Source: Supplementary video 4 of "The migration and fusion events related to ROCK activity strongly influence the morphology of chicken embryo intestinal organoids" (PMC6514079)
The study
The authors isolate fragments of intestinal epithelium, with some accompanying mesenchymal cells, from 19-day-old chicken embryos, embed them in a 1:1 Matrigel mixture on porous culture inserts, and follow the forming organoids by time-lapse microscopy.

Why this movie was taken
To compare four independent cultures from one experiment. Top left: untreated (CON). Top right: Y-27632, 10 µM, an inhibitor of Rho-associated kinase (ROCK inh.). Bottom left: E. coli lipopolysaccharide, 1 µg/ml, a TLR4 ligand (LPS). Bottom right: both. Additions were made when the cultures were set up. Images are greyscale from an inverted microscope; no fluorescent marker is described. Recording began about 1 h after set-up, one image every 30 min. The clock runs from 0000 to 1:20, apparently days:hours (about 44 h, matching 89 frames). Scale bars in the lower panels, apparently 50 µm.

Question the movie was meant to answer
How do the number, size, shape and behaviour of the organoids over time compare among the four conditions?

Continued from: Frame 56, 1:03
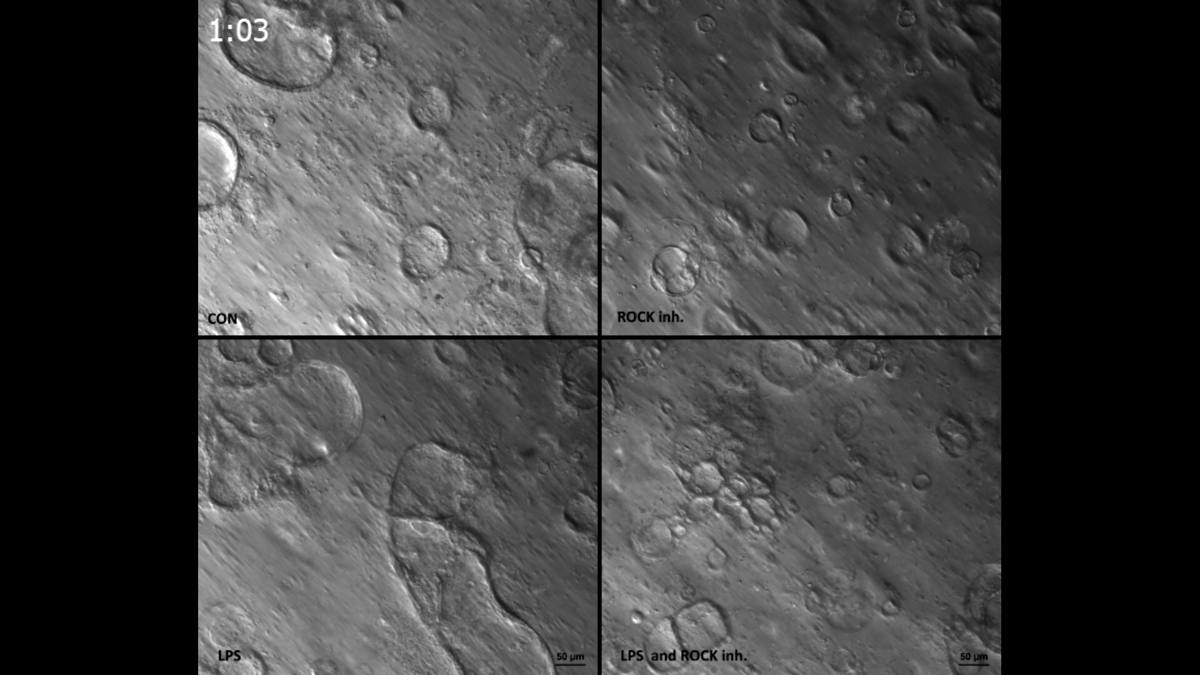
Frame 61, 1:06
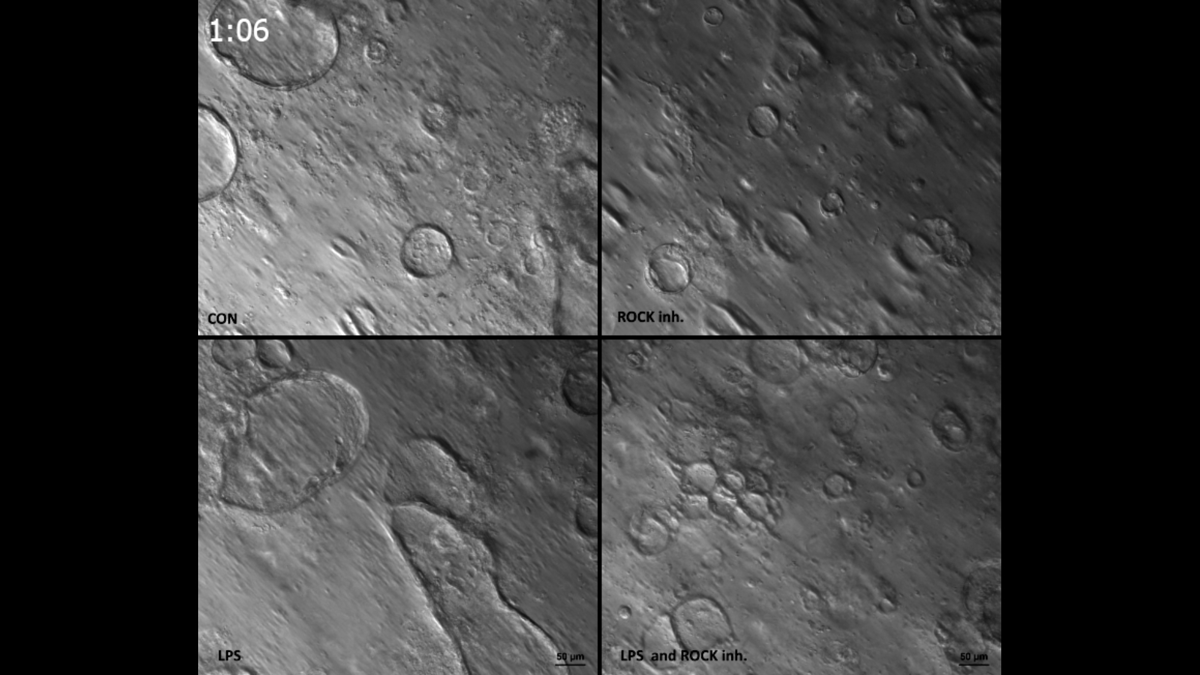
Under LPS, sacs are joining while one empties again, and in the control a joined cyst rounds up under pressure. The LPS edge vesicle and the sac beside it progressively come to share one smooth wall, forming a body roughly 240 µm across with folded epithelium inside. This favours lumen joining over simple collapse. The nearby central sac shrinks again from about clock 1:04, its wall crumpling as the elongated sac's tip bears on it. A second shrinkage after refilling supports leakage and resealing, though contraction could also expel fluid and defocus may exaggerate it.

In the control, the large marginal sac draws its visible wall back by roughly 60 µm from about clock 1:04 to 1:06. Much of it lies beyond the field and a bulb attached to it shifts the same way, so it may be partly displaced and deflation is only probable. The recently joined cyst goes from oval to a sharp sphere about 85 µm across, as expected if wall tension is evening out around a common lumen.

Under inhibitor alone, the rimmed ball now presents one prominent cavity, but its changing views leave merging and rotation equally possible. With LPS plus inhibitor, the grape-like cluster persists.

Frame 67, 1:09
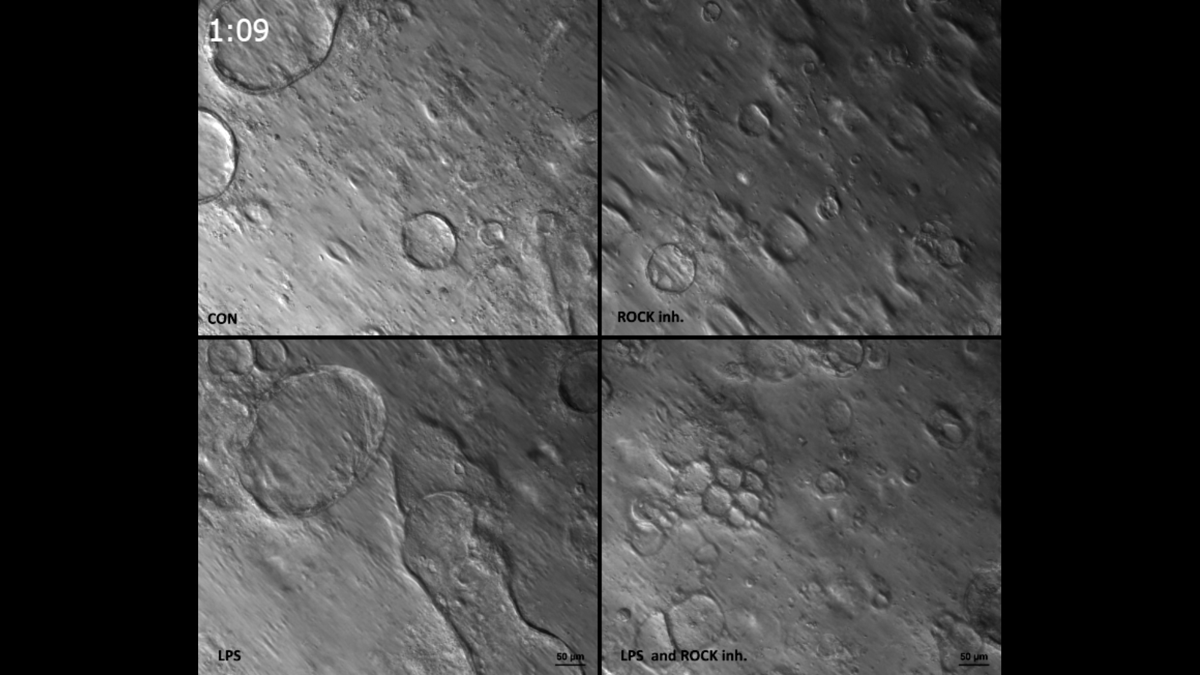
The LPS sacs are redistributing tissue and wall as pressurised epithelia in contact. The edge body, still about 240 µm across, draws its inner end away from the marginal tissue while its far side advances steadily, becoming a smoother, rounder oval. This looks like rounding up and displacement more than net inflation. The elongated sac's blunt tip becomes a narrow dome pushing into the softened central sac, and their outer walls now run on continuously. This may be an early stage of joining, but the domed partition remains.

In the control, the marginal sac fades from view, while the fused cyst swells slightly from about 85 to 90 µm, as slow fluid entry would produce.

Under inhibitor alone, internal walls reappear within the unchanged rim of the ball, as expected if it rotates, though infolding is an alternative. With LPS plus inhibitor, the grape-like vesicles pack closer, with flattened shared borders, and in the last half hour the wall between the largest vesicle and its neighbour begins to fade. These two lumens may be opening into each other, so the cluster is not fixed in its divided state.

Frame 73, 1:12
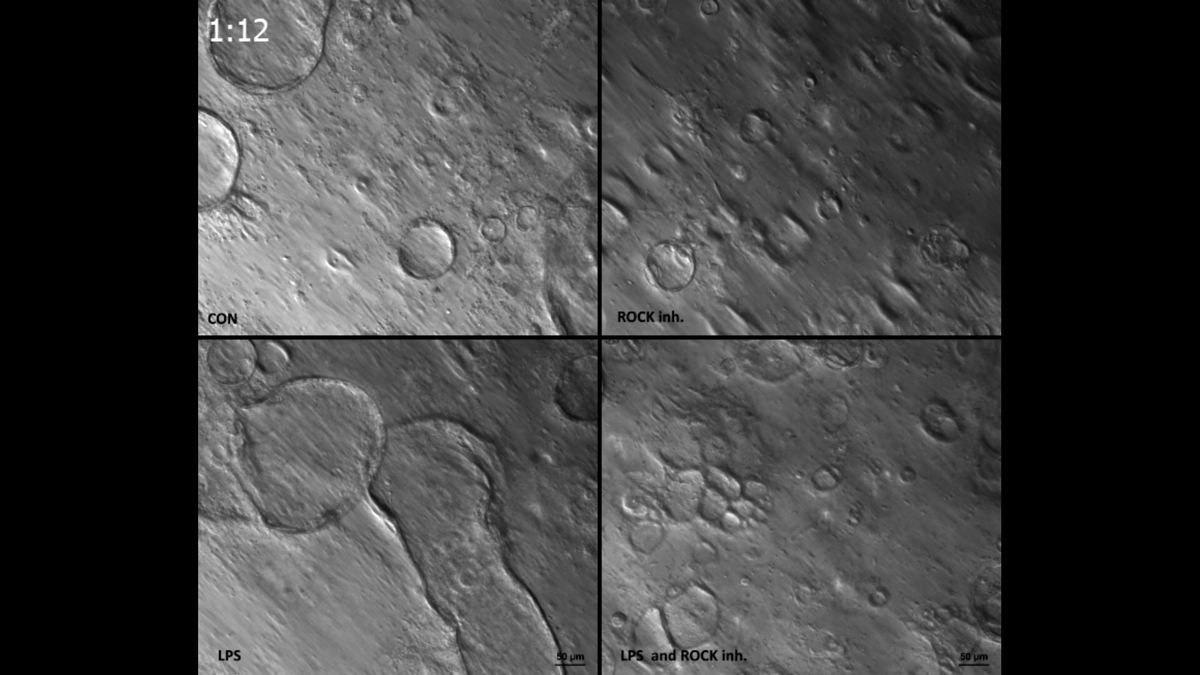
Under LPS, the elongated and central sacs are completing a join, which supports my tentative reading of their continuous walls. The domed partition advances through the central sac, loses its clear edge on the inner side, and by clock 1:12 survives only as a fold along the outer wall, leaving one broad chamber with a smooth, rounded tip. Probably the apposed epithelia opened and retracted while fluid from the elongated sac refilled the softened one. One sac unfolding to fill the other could look similar. The tip now presses against the edge body, which keeps its own wall and roughly its size.

In the control, the fused cyst enlarges slightly, to about 94 µm.

With LPS plus inhibitor, two neighbouring vesicles of the grape-like cluster become one of roughly 65 by 85 µm, their dividing wall fading steadily to a low ridge by about 1:11. This second merger confirms that lumens can join with Y-27632 present; the remaining vesicles stay separate and become more angular, as expected from mutual pressure. Under inhibitor alone, two touching cysts come to share one outline, though overlap in depth is possible, and the rimmed ball again shows one main cavity with a rim fold.

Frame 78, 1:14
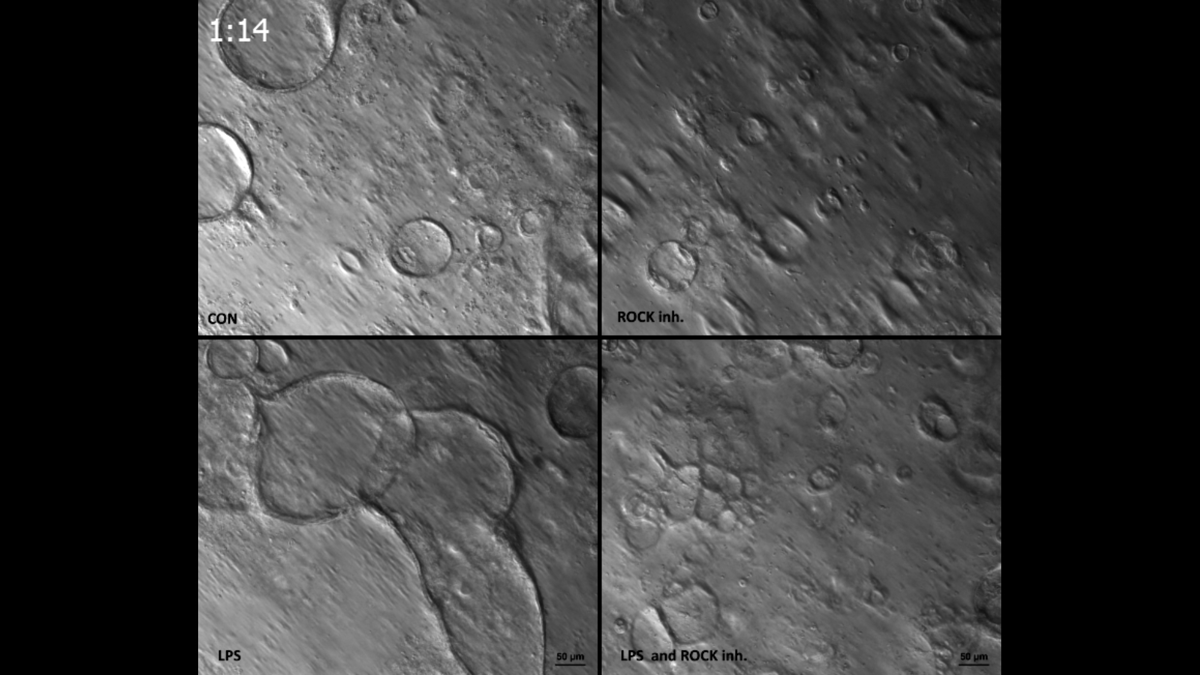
Under LPS, the joined sac is refilling at its tip. From about clock 1:13 the crumpled outer wall smooths and bulges out, leaving a rounded bulb above a narrow waist. Continued ion and water transport probably unfolds the slack epithelium, or contraction lower in the sac pushes fluid into the tip. The remnant fold largely disappears, consistent with one common chamber.

The edge body advances against this bulb, and by clock 1:14 their walls cross, enclosing a lens roughly 70 µm wide. Both outlines remain visible through it, so the sacs are probably overlapping in depth; close apposition could precede fusion, but no opening is evident.

In the control, the fused cyst widens slightly to about 100 µm and a granular clump appears within its outline, perhaps shed cells or a wall fold. Under inhibitor alone, the ball keeps its size while its internal folds shift, as rotation or infolding would produce, and a small cyst appears against its side. With LPS plus inhibitor, the merged vesicle stays a single chamber with a low internal ridge, while some neighbouring borders blur, as likely from defocus as from merging.

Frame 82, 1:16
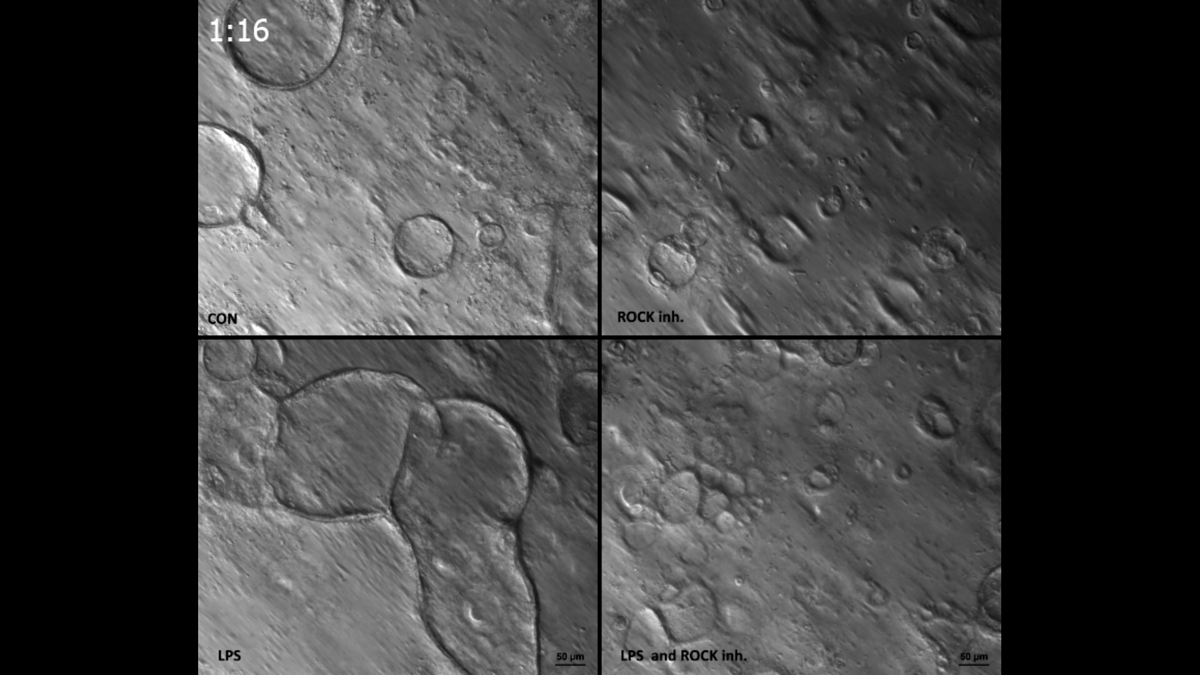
Under LPS, the edge body and the refilled bulb now meet along one common wall. The overlapping lens narrows from its lower end: the bulb's boundary sharpens into a nearly straight partition, while the edge body's wall inside it fades until only a short upper hook remains. Similar pressures on both sides would flatten such an interface, so direct apposition now fits better than my reading of mere overlap in depth, though tilting or a focus change could contribute. The lumens still look separate. Both bodies shift about 25 µm away from the marginal tissue, so the bulb is being displaced as well as rounded.

In the control, the granular clump disappears from the fused cyst, which stays about 100 µm across, so it was a transient fold or moving contents. A sac at the field's edge bulges modestly farther.

Under inhibitor alone, the two cysts that had come to share an outline now form one rimmed ball about 75 µm across, still chambered inside, while the larger ball keeps its notch. With LPS plus inhibitor, the merged vesicle rounds into a smooth single chamber, its low ridge flattening, so the join is lasting; its neighbours stay distinct, so their earlier blurring was probably defocus.

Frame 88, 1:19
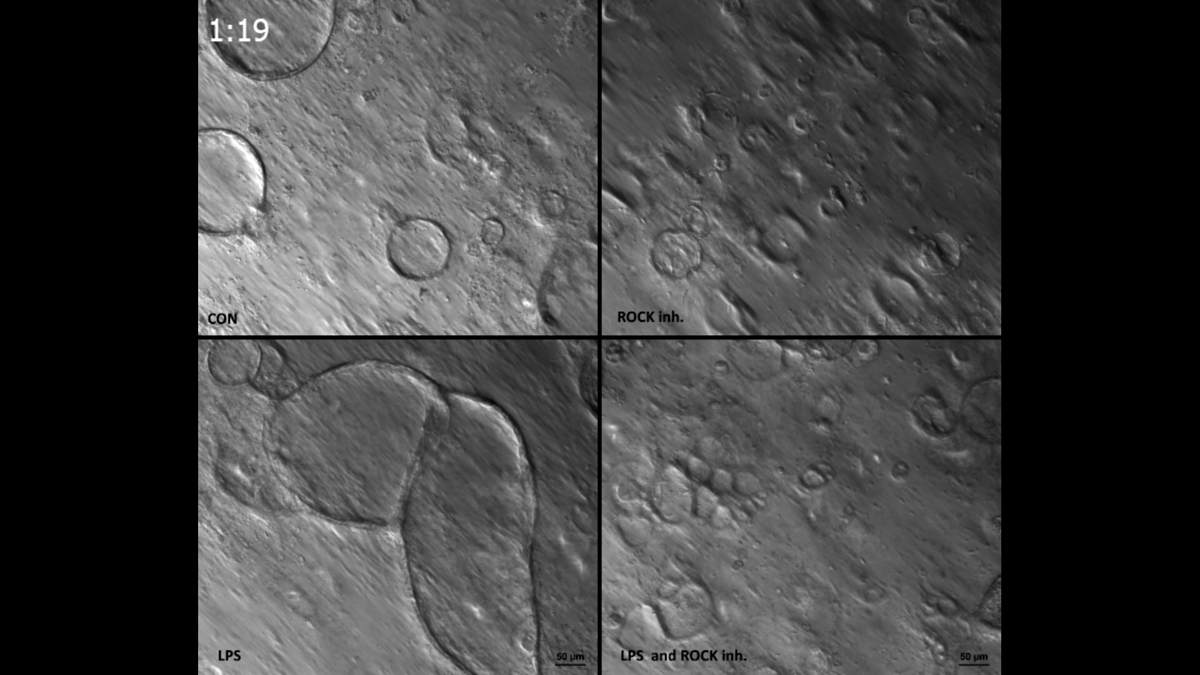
Under LPS, the joined sac is inflating into one smooth chamber, the clearest support so far for lasting fusion of the elongated and central sacs. Its waist opens progressively from about 170 to 220 µm, while the kinked outer wall straightens and the notch fades to a faint internal line. Fluid entry probably unfolds the slack epithelium, though fluid shifting from lower in the sac could contribute. The partition with the edge body persists and the upper hook remains, so those lumens still appear separate.

In the control, a sac at the margin rounds into a convex wall, mostly in the last half hour, perhaps by refilling or rotating into view; the fused cyst stays near 100 µm.

Under inhibitor alone, the ball's main cavity gives way to a scalloped, compartmented interior without much size change, a further change of view that fits rotation or infolding. With LPS plus inhibitor, the merged vesicle stays single among distinct neighbours, and a ringed cyst about 120 µm across comes into focus at the field's edge beside a smaller one, without visible fusion.

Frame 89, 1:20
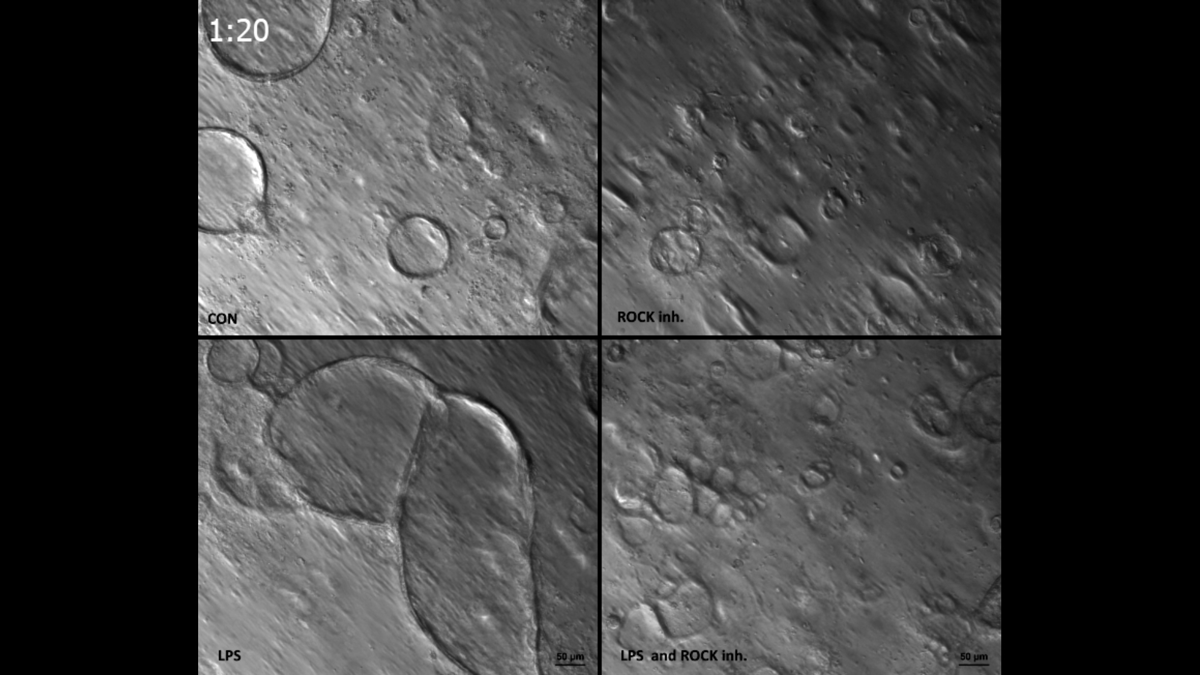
Over this last hour the LPS sacs settle rather than grow. The partition between the edge body and the joined sac stays straight, and the upper hook shrinks to a short, thick wedge. This fits two pressurised epithelia pulling slack wall into a shared border, with no opening visible. The joined sac keeps its width of about 220 µm, but a slight notch and faint internal line return at its waist. I therefore overstated the waist's smoothing: a fold persists, although the lumen still looks continuous.

In the control, the fused cyst holds near 100 µm and a small neighbour turns from oval to round. Under inhibitor alone, the ball remains compartmented; with LPS plus inhibitor, the merged vesicle and its separate neighbours persist, as does the straight wall dividing the two sacs near the field's edge.

By the end, the largest smooth sacs lie in the control and LPS fields, and smaller or clustered vesicles in both inhibitor fields. Cysts formed and some lumens merged despite Y-27632, so reduced ROCK contractility may slow consolidation but does not prevent it. Fewer, smaller fragments at the start could also explain the smaller organoids; single fields cannot settle this, nor whether LPS enlarges organoids.

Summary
Embryonic intestinal epithelium rebuilds closed, fluid-filled sacs from torn fragments. Cells adhere, seal and probably polarise with their apical sides inward, so ion and water transport can open a lumen; neighbouring units supply extra wall by joining. At 0000 the tissue was granular clumps. Some rounded within the first hour, and by 03 control and LPS clumps were joining neighbours. Rimmed, cyst-like bodies appeared from about 08 to 10, including with Y-27632. From 14 to 22, cysts came to share outlines and large smooth sacs formed in the control and LPS cultures. A control pair met across a straight wall at 1:01, lost it by about 1:02 and swelled to roughly 100 µm by 1:16. Under LPS, the elongated and central sacs became one chamber by 1:12, after the central one had shrunk and refilled; by 1:20 it was about 220 µm wide and pressed flat against the edge body. Both inhibitor cultures kept mostly smaller or clustered vesicles, but with LPS plus inhibitor two pairs of chambers lost their dividing walls, at about 1:00 and from 1:09 to 1:11.

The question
The movie answers partly. All four cultures form cysts. Control and LPS organoids become large, smooth sacs, joining, bulging and sometimes deflating (1:01 to 1:20); the largest lie in the LPS field. Inhibitor organoids in focus remain mostly small and round, about 25 to 120 µm, or form compartmented balls and grape-like clusters (1:01, 1:12, 1:20). Their behaviour differs less than their size, since they too join and sometimes merge lumens, and one ball probably rotates, as untreated organoids of the same study do. Adding LPS does not visibly cancel the size difference. Number is poorly answered: large sacs replace many fragments in control and LPS, while small cysts look more numerous with inhibitor, but organoids leave focus. Single fields with unequal starts (0000) cannot establish treatment effects, including whether LPS enlarges organoids.

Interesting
First, sacs shrink and refill: the LPS central sac narrowed near 23, widened by 1:03, shrank by 1:06 and refilled by 1:14. This could reflect leakage and resealing, or contraction expelling fluid, and pressure from the advancing neighbour may help. I am moderately sure of the volume change, less of its cause; luminal dextran with three-dimensional volume imaging, plus blocking CFTR or myosin, would separate these.

Second, touching walls have different fates: a control wall vanished within about two hours, whereas the LPS partition was still there at 1:20, about four hours after it formed, and a wall between two sacs under LPS plus inhibitor lasted about 30 hours, from 14 to 1:20. Opening may need local junction remodelling or cell loss beyond contact; in other epithelial cysts, strong cell adhesion can hold back lumen fusion (PMC12238380). Confidence is moderate, since rotation can hide walls; membrane, ZO-1 and caspase reporters, with dye injected into one lumen, would test it.

Third, lumens merged with Y-27632 present: two vesicles of the grape-like cluster became one from 1:09 and stayed so to 1:20, as did two chambers of a nearby group from about 1:00. Pressure may open walls without strong ROCK activity, as in MDCK cysts, which fuse despite myosin inhibition (PMC12238380), while many vesicles still stayed divided. Confidence is moderate that these walls opened and low that ROCK slows merging; washing out Y-27632, checking myosin phosphorylation and filming size-matched clusters in replicate would test it.

